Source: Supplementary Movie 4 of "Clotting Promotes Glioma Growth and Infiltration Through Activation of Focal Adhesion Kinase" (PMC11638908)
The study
The authors embed human glioblastoma cells in three-dimensional gels made of clotted plasma, purified fibrin or Matrigel basement membrane matrix, and compare how cells of different lines behave in them. They also study tumours in patient tissue and in mice.

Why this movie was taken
It belongs to a set of live recordings comparing three glioblastoma lines (U87MG, U373MG, U343MG) and different matrices. This one shows U373MG cells on day 1 after embedding in fibrin. According to the methods, fibrin gels were made from human fibrinogen (2 mg/mL) clotted with thrombin and calcium, and covered with medium. No drug or gene knockdown is mentioned for this movie. Single panel, greyscale phase-contrast, no fluorescent marker; cells lie at different depths in the gel, so some are out of focus. The methods give one image every 10 min; no clock or scale bar is seen in the frames supplied, and the exact start time after embedding is not stated.

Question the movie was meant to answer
What do U373MG cells do in a fibrin gel during the first day, in terms of shape, position and number?

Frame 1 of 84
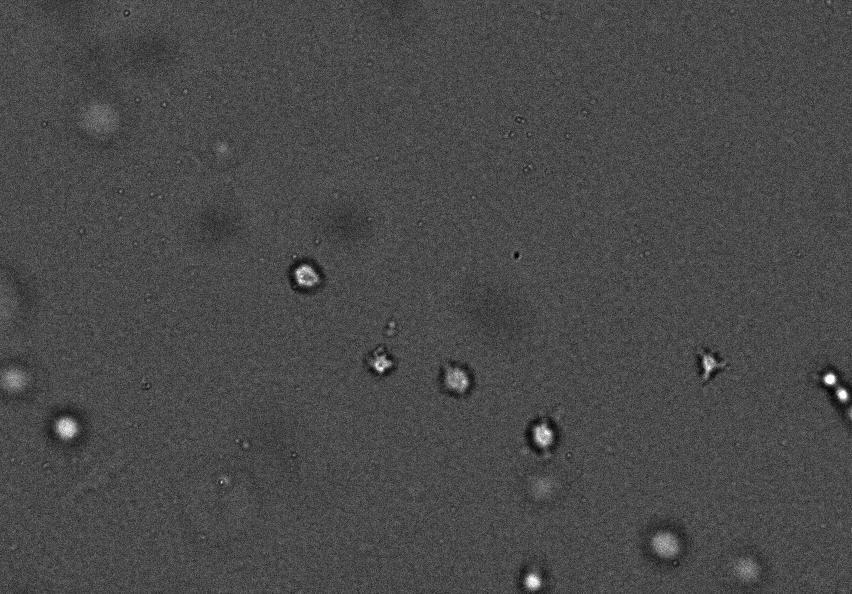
The system is a set of human glioblastoma cells held singly inside a fibrin clot. Thrombin cuts fibrinogen so that it polymerises into a fibre mesh, too fine to resolve here, which acts as both scaffold and obstacle. In other work, cells grip fibrin through integrins such as αvβ3, push out actin-driven protrusions and pull on the fibres with myosin. They pass through by squeezing between the fibres or by dissolving them, for instance with plasmin generated through urokinase. The movie asks whether U373MG cells use this matrix to spread, move or multiply during the first day.

For now most cells remain compact and round, as expected after detachment from culture and suspension in the setting gel; their thick bodies look bright in phase contrast, and the blurred ones lie at other depths. They are sparse, with few contacts apart from a short row of small, bright rounded bodies at one edge, which could be cells or fragments. Engagement with the matrix may already have begun unevenly: one small cell extends three pointed processes, another is star-shaped, and a few round cells have ragged margins. These are probably early protrusions gripping fibrin, but shrinkage or blebbing of stressed cells could look similar, and one frame cannot decide.

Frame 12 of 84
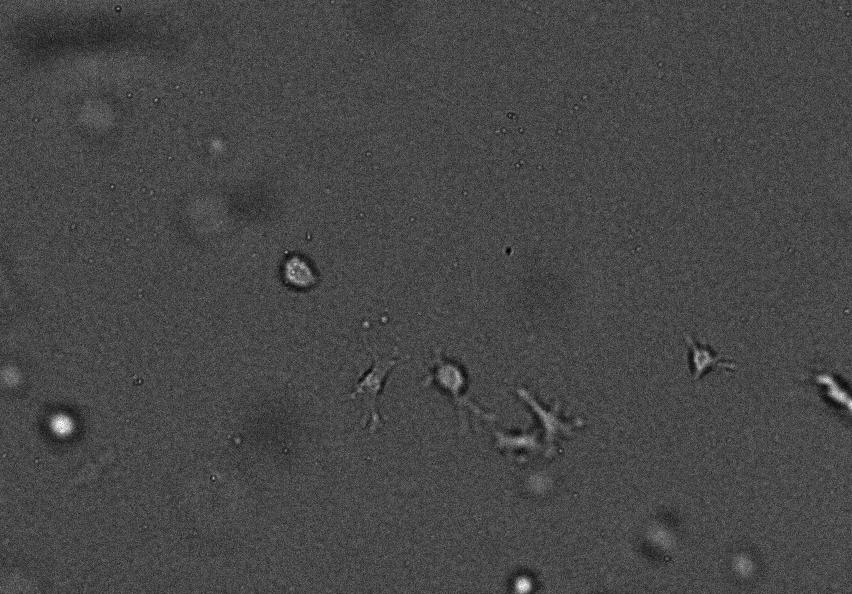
The cells have begun to engage the fibrin, and most of their shape change comes in one abrupt step after about an hour of near-stasis. Several separate cells change together between consecutive images, so a recording gap is possible and I would not take a speed from it. The star-shaped cell draws out into a thin spindle with long processes, while its rounder neighbour keeps its body but sends out branching arms, one of which has shortened again by now. This looks like actin-driven probing, probably through integrin grip on fibres, and it argues against shrinkage or blebbing. Bodies hardly travel: the cells are anchoring and exploring, not yet migrating.

One round cell is replaced by two bright bodies that then spread into branched cells. Division is the likeliest reading, although two overlapping cells separating would look similar. The edge row also elongates, so it probably contains living cells. Other cells stay round, so the response is uneven.

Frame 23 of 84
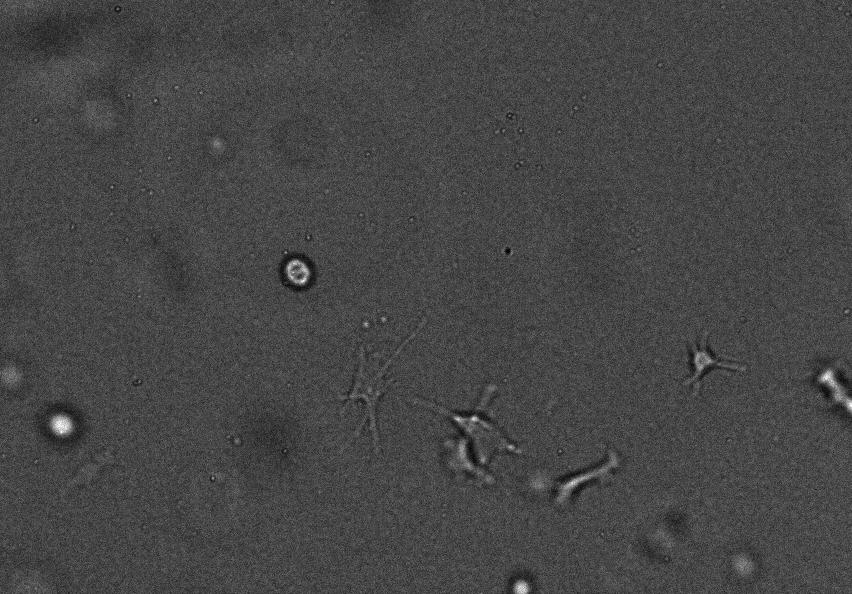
Some cells now move from anchoring to migration, while the gel around others may be giving way. A faint, roughly circular boundary, about seven rounded-cell widths across, emerges around the ragged round cell and widens slightly. Inside it a blurred round body hops about half a cell width per image, while blurred cells well outside hold still. This suggests local softening or dissolution of fibrin; in other 3D cultures cells degrade fibrin through plasminogen activation [PMC5809876]. No enzyme or fibre is seen here, and a bubble or optical edge could look similar.

The two probable daughters separate over under an hour: one draws out into a spindle and shortens, while the other travels toward the round-bodied neighbour. Bodies follow the extended arms, which suggests mesenchymal-type movement: actin extends a process, adhesions hold and myosin pulls. After contact the neighbour branches and the pair overlaps, so I cannot say which is which.

The thin spindle cell flattens and lengthens its processes without travelling. The ragged round cell draws in to a smooth ring. This may be mitotic rounding, but detachment or a focus shift would look similar.

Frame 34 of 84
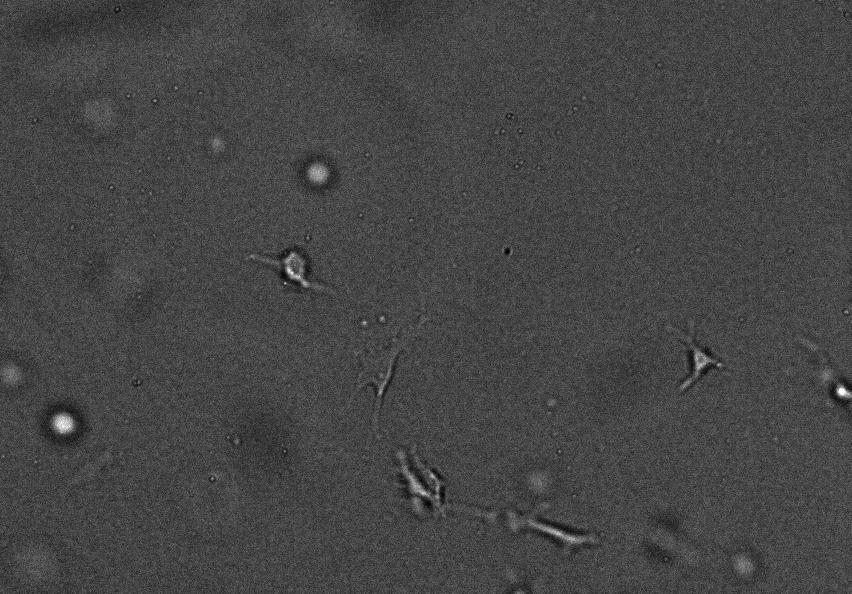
The ring-shaped cell divides, which supports mitotic rounding and weakens the detachment and focus-shift readings. Two bodies replace the ring within one image, about 3.8 h into the recording, so the actomyosin ring has probably pinched the cell in two. They then press into one compact mass, which turns ragged and extends opposite processes. This is probably two overlapping daughters regripping, but refusion after failed cytokinesis remains possible.

The division lies inside the circular boundary, which sharpens and widens to nearly nine rounded-cell widths, as a spreading zone of fibrin loss would. The blurred body within it comes into focus as a smooth round cell, wandering irregularly without protrusions; its depth has changed, so it is probably loose in softened or liquid gel and carried rather than crawling. Round cells outside stay put.

The tripolar cell pushes out one long process, then withdraws it with its body in place. The thin flat cell loses several arms and narrows to a spindle. The overlapping pair shifts away from it as a unit, while the migrating spindle cell turns its long axis and ends nearly touching a process from the pair.

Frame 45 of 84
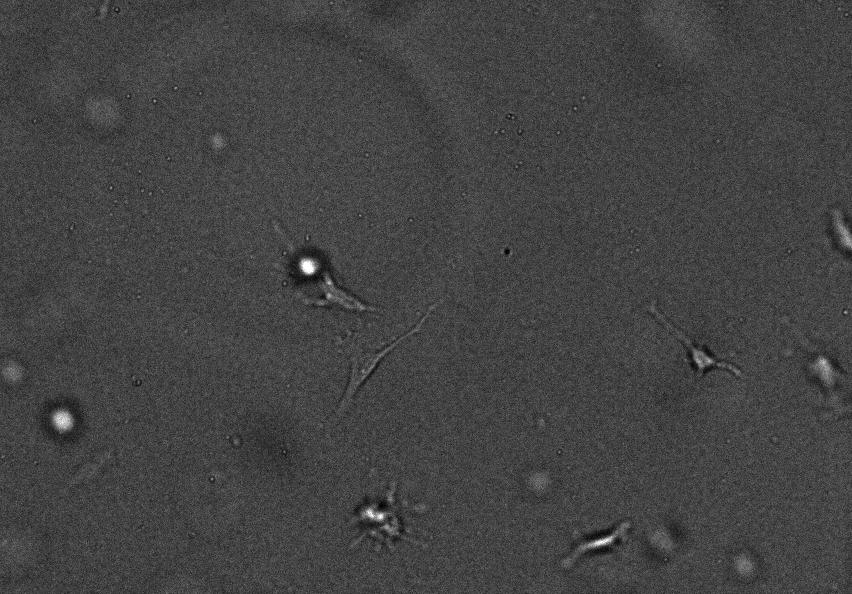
The spread cells keep remodelling their grip, and one contact breaks. The migrating spindle cell's process meets one from the overlapping pair, then the spindle withdraws its contacting end within about two images, turns and shifts slightly away. The pair's long arm outlasts the contact, then retracts; the pair moves the opposite way and contracts into a body with many thin spikes. This resembles contact inhibition of locomotion, though one encounter cannot prove it.

The post-mitotic mass flattens broadly, then narrows and shifts as one outline, so two daughters remain unconfirmed. The tripolar cell lengthens two opposed processes while its body holds, and the thin flat cell branches, then becomes a longer spindle.

The wandering round cell is better read as two bodies: it alternates between one and two profiles as a doublet turns. It tumbles across the inside of the circular boundary, about half a cell width per image and without visible protrusions, until it lies over the post-mitotic mass. A round cell outside the boundary barely moves. This fits a doublet freed by dissolving fibrin and drifting or sinking, rather than crawling. The boundary still widens, but more slowly.

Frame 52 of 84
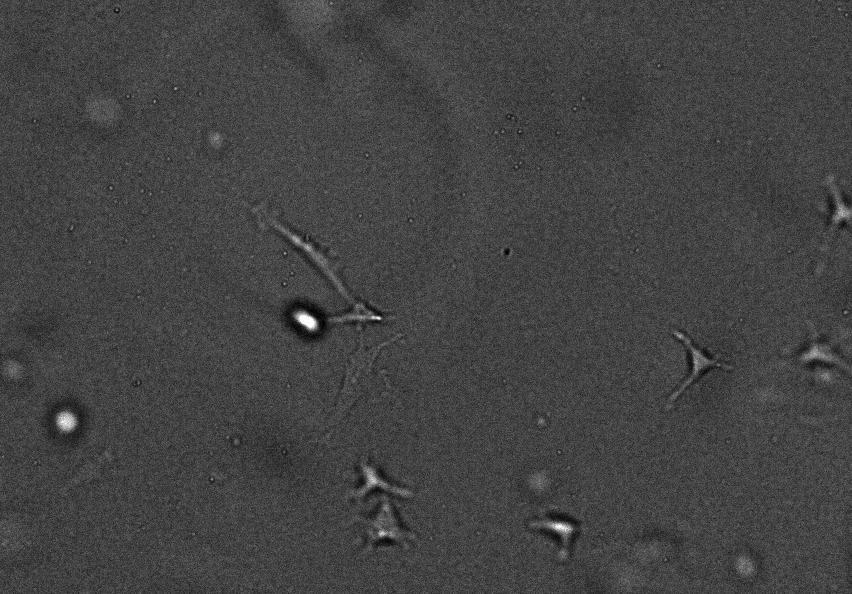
The overlapping masses now resolve into separate cells, so the apparent rise in number reflects separation, not new division. The spiky body lengthens its arms, then parts into two branched cells lying close together, supporting the overlapping-pair reading. The post-mitotic mass also resolves: a broad, faint body narrows into a long spindle along its earlier process, while a second slender body extends across its base. This makes two daughters more likely than failed cytokinesis, although they still touch and one branched cell is not fully excluded.

The round doublet keeps turning but its travel slows as it reaches the circular boundary, beside the slender daughter. If the boundary is the edge of dissolved fibrin, the loose doublet has met firmer gel there; adhesion to the daughter could also be stopping it. Its lack of visible protrusions argues against ordinary mesenchymal crawling.

The thin flat cell broadens and withdraws its long arm beside the slender daughter, perhaps after contact. The tripolar cell grows one process as another shortens, its body nearly fixed. The migrating spindle reverses toward the pair and bends, so any repulsion was brief. The far round cell remains unchanged.

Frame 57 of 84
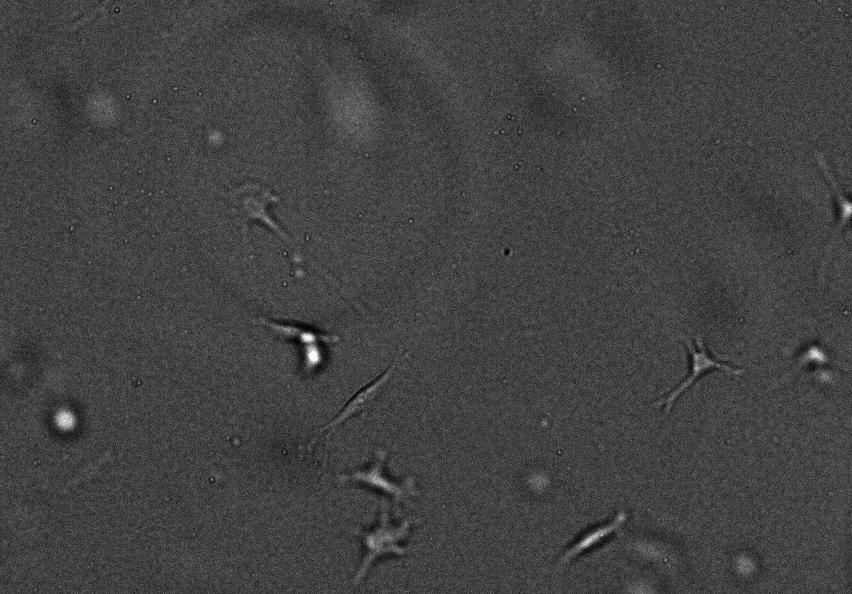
The two probable daughters now part as separate migrating cells, which settles that cytokinesis succeeded and rules out one branched cell. The longer one, inside the circular boundary, pulls its body toward its far end, where a broad front spreads and a thin tail lags behind. This is mesenchymal polarity: probably actin-driven protrusion ahead and myosin-driven retraction behind. It spreads very thinly, so if the fibrin there has dissolved it may be crawling on the dish or remaining matrix. Two small round bodies settle into view beside the tail, probably loose debris or fragments.

The slender daughter crawls the opposite way, past the doublet, and re-emerges beyond it. The doublet turns from end-on to lengthwise and shifts only slightly while staying against that cell at the boundary, so being held by the cell or by firmer gel is likelier than crawling of its own.

The migrating spindle straightens and moves away from the pair, reversing again. The pair stays close: one cell compacts briefly, then respreads, while the other swaps side arms for a tail. The thin flat cell narrows to a spindle, and the tripolar cell adds short processes without travelling. No new division is visible, and the far round cell remains unchanged.

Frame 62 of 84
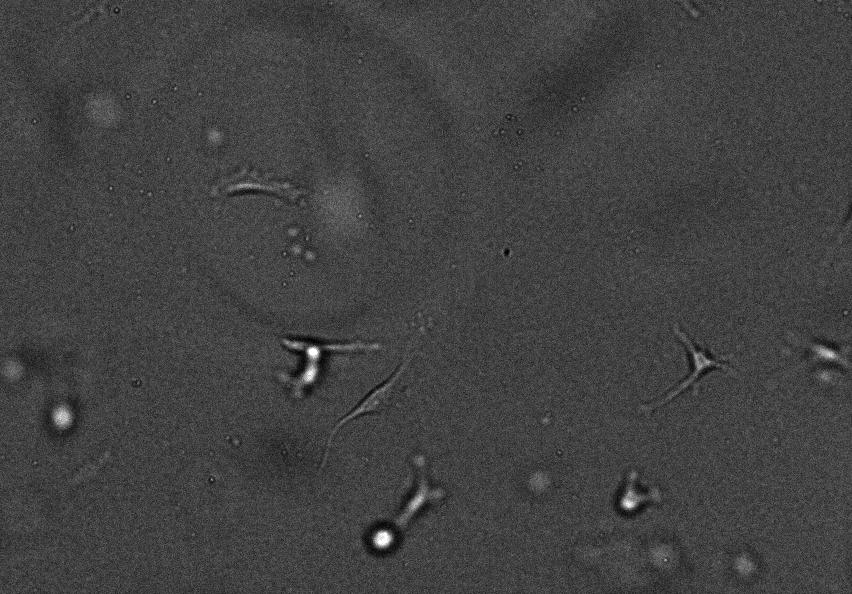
One cell of the pair probably enters mitosis. It narrows to a spindle, then within one image becomes a bright, smooth sphere at the same spot, as expected when adhesions are released and the actomyosin cortex tightens. Abrupt detachment or death could look similar, and no daughters are visible yet. Its neighbour shortens, then extends a process that reaches the sphere.

The longer daughter loses its thin tail within about one image and re-forms as a crescent with a ruffled convex edge, probably a lamellipodial front. A third small round body joins the two near its old path; they were there before the tail retracted, so drifting debris is likelier than remains of the tail.

The slender daughter shortens its old leading end and rapidly grows a long process the opposite way, so its polarity reverses. The doublet's lower body now sends out short protrusions, weakening my purely passive reading. It does so at the outer margin of the circular zone, where firmer fibrin may again offer a hold.

The migrating spindle, passing a cell at another depth, contracts into a compact body with short arms. The tripolar cell lengthens its processes without travelling; the far round cell stays unchanged.

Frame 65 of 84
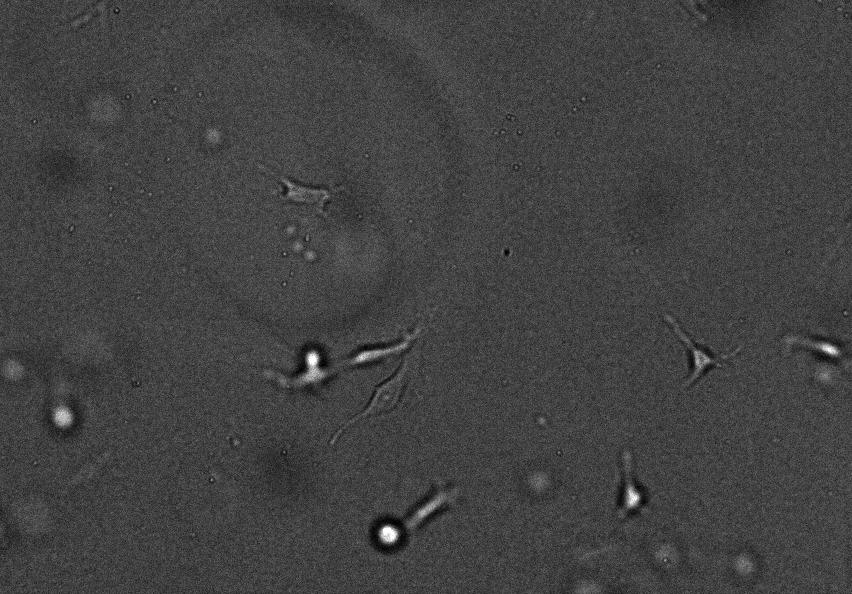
The slender daughter turns its reversed polarity into movement. Its process lengthens first, then the body slides into it, so the cell becomes a spindle beyond the doublet with only a thin tail trailing back. Protrusion followed by body translocation fits actin-driven extension, adhesion and myosin contraction. The doublet stays behind, and its lower body spreads and sends a process the opposite way, so it now clearly grips something, probably fibrin; the upper body stays round. Both spreading cells lie along the margin of the circular zone, where remaining fibrin could guide them.

The longer daughter loses its ruffled convex front within about one image, shifts along its former long axis and compacts into a short body with spiky corners, so that front did not set a lasting direction.

The suspected mitotic cell has been a smooth sphere for about 40 minutes, compatible with mitosis but still without daughters. Its neighbour withdraws its arms, then re-extends as a rod. The tripolar cell abruptly shortens its longest process with its body nearly fixed, perhaps after an adhesion released. The migrating spindle cell, still compact, swaps two arms for one.

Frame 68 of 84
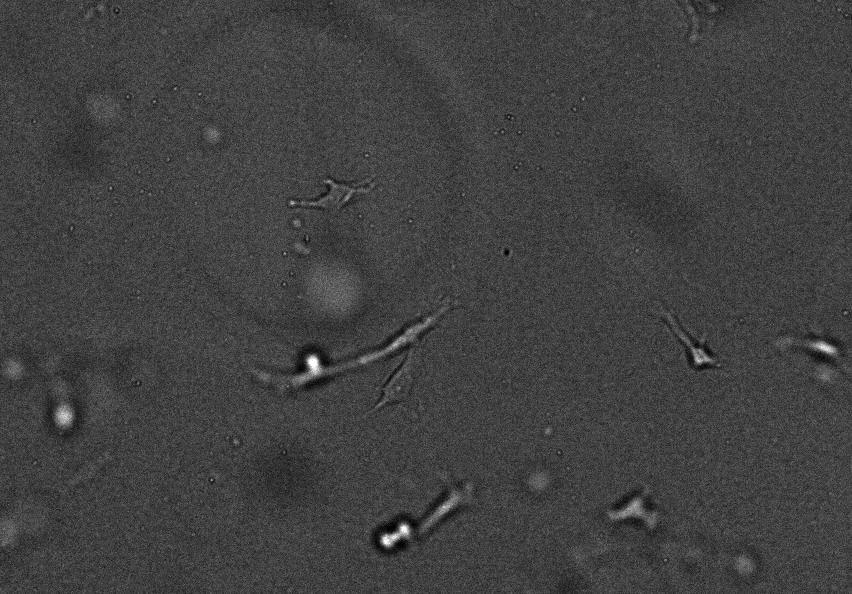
The rounded cell of the pair now divides, confirming the mitotic reading and making detachment or death unlikely. After at least 40 minutes as a sphere it elongates, then pinches into two bright lobes joined at a waist, all within about three images. The lobes probably reflect anaphase elongation followed by closure of an actomyosin ring; full separation is not yet visible. Its rod-shaped neighbour stays spread beside it.

The slender daughter stretches further along its migration path, while the doublet's lower body lengthens in line behind it. Together they form one nearly continuous strand that curves along the margin of the circular zone. Guidance by the edge of remaining fibrin is therefore a good candidate, though mutual adhesion is possible and their boundary is unresolved. The upper body stays round.

The thin flat cell abruptly withdraws its long rear process. The longer daughter narrows, then branches and shifts sideways. The tripolar cell loses side arms but keeps one long process, its body barely moving. The migrating spindle cell, still compact, forks at its base, then drops its long arm within one image: probing without lasting direction.

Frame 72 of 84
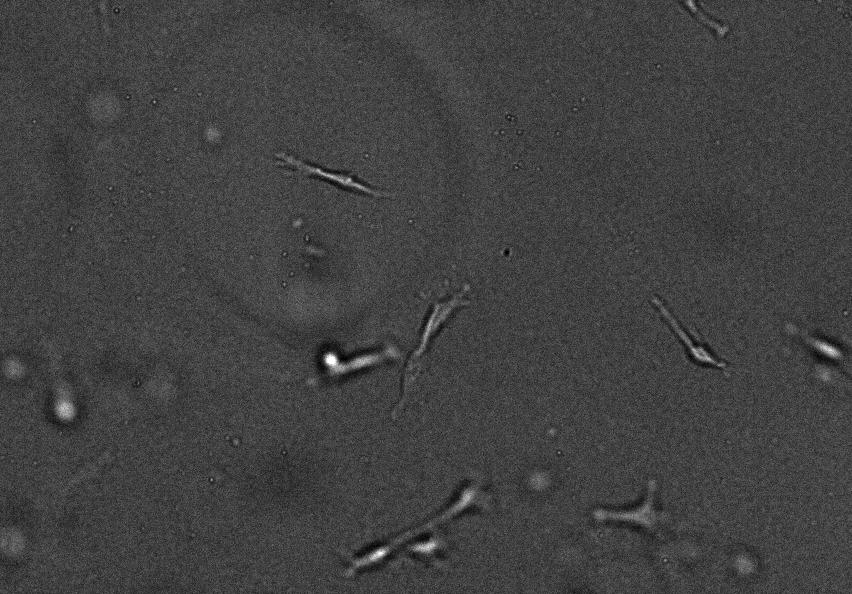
The dividing cell completes separation, adding one cell, and both daughters regrip the fibrin almost at once. The two lobes are distinct bodies by the next image, send out short processes an image later, and are spread within about 40 minutes of the waist stage. One elongates while the rod-shaped neighbour extends toward it, so the two now look like one strand whose boundary is unresolved; the other daughter stays short alongside.

The earlier strand breaks, showing that the slender daughter and the doublet's lower body were separate cells. The slender daughter withdraws its rear and swings alongside the thin flat cell. The lower body then retracts its far end and shortens toward them, and the round upper body shifts with it, probably carried by adhesion to a contracting neighbour.

The longer daughter drops its branches within about two images and becomes a spindle, which then lengthens. The compact migrating cell grows two arms, while the tripolar cell holds its place.

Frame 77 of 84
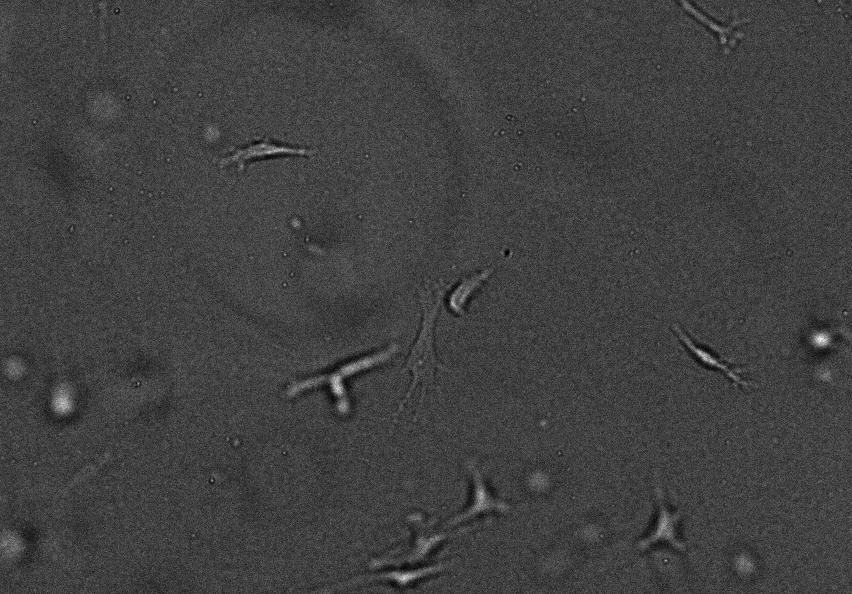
The doublet's last round body now spreads, so the whole doublet is engaged with fibrin and I should no longer treat this body as mere cargo. It moves onto its partner, then extends a process on the opposite side over about three images, losing its bright, thick profile; the partner lengthens both ways.

The longer daughter shows a cycle of mesenchymal movement: its rear retracts within about two images into a compact, ragged-fronted body, which shifts forward and then stretches again. Adhesion release and myosin contraction probably drive this.

The slender daughter probably parts from the thin flat cell as a compact, curved body, although overlap obscures identities; the other cell remains widely spread.

The strand in the recently divided group resolves into three cells, both daughters and their neighbour, so this is separation, not new division. The compact migrating cell drops its long arm within one image and becomes star-shaped. A cell at the edge rounds into a bright sphere, possibly entering mitosis, but detachment or a turn end-on remains possible.

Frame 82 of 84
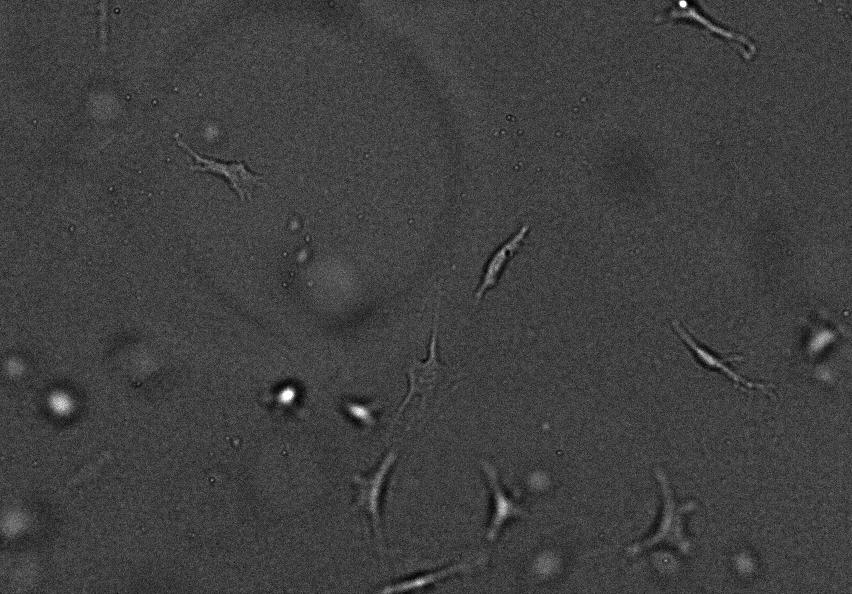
The doublet's two cells lose their long, spread hold on the fibrin and part. After little change, both shorten into thick, bright bodies within the same image interval, and a gap opens between them by the next image. This simultaneous recoil suggests they were mechanically coupled, so one adhesion failing under myosin tension could have released both. One becomes nearly spherical; entry into mitosis is possible, but no daughters appear.

The recently divided group also disperses: its members keep touching through processes for a few images, then the middle cell draws into a spindle and the contact is lost, while the neighbour below compacts and re-extends. The slender daughter lengthens and moves away from the thin flat cell, which narrows its upper process and gathers its body lower down, supporting their separation.

The edge cell's sphere turns irregular within an image or two without dividing, which weakens my mitotic reading. The tripolar cell lengthens processes with its body fixed, and the longer daughter compacts, re-extends and turns. No new division is visible.

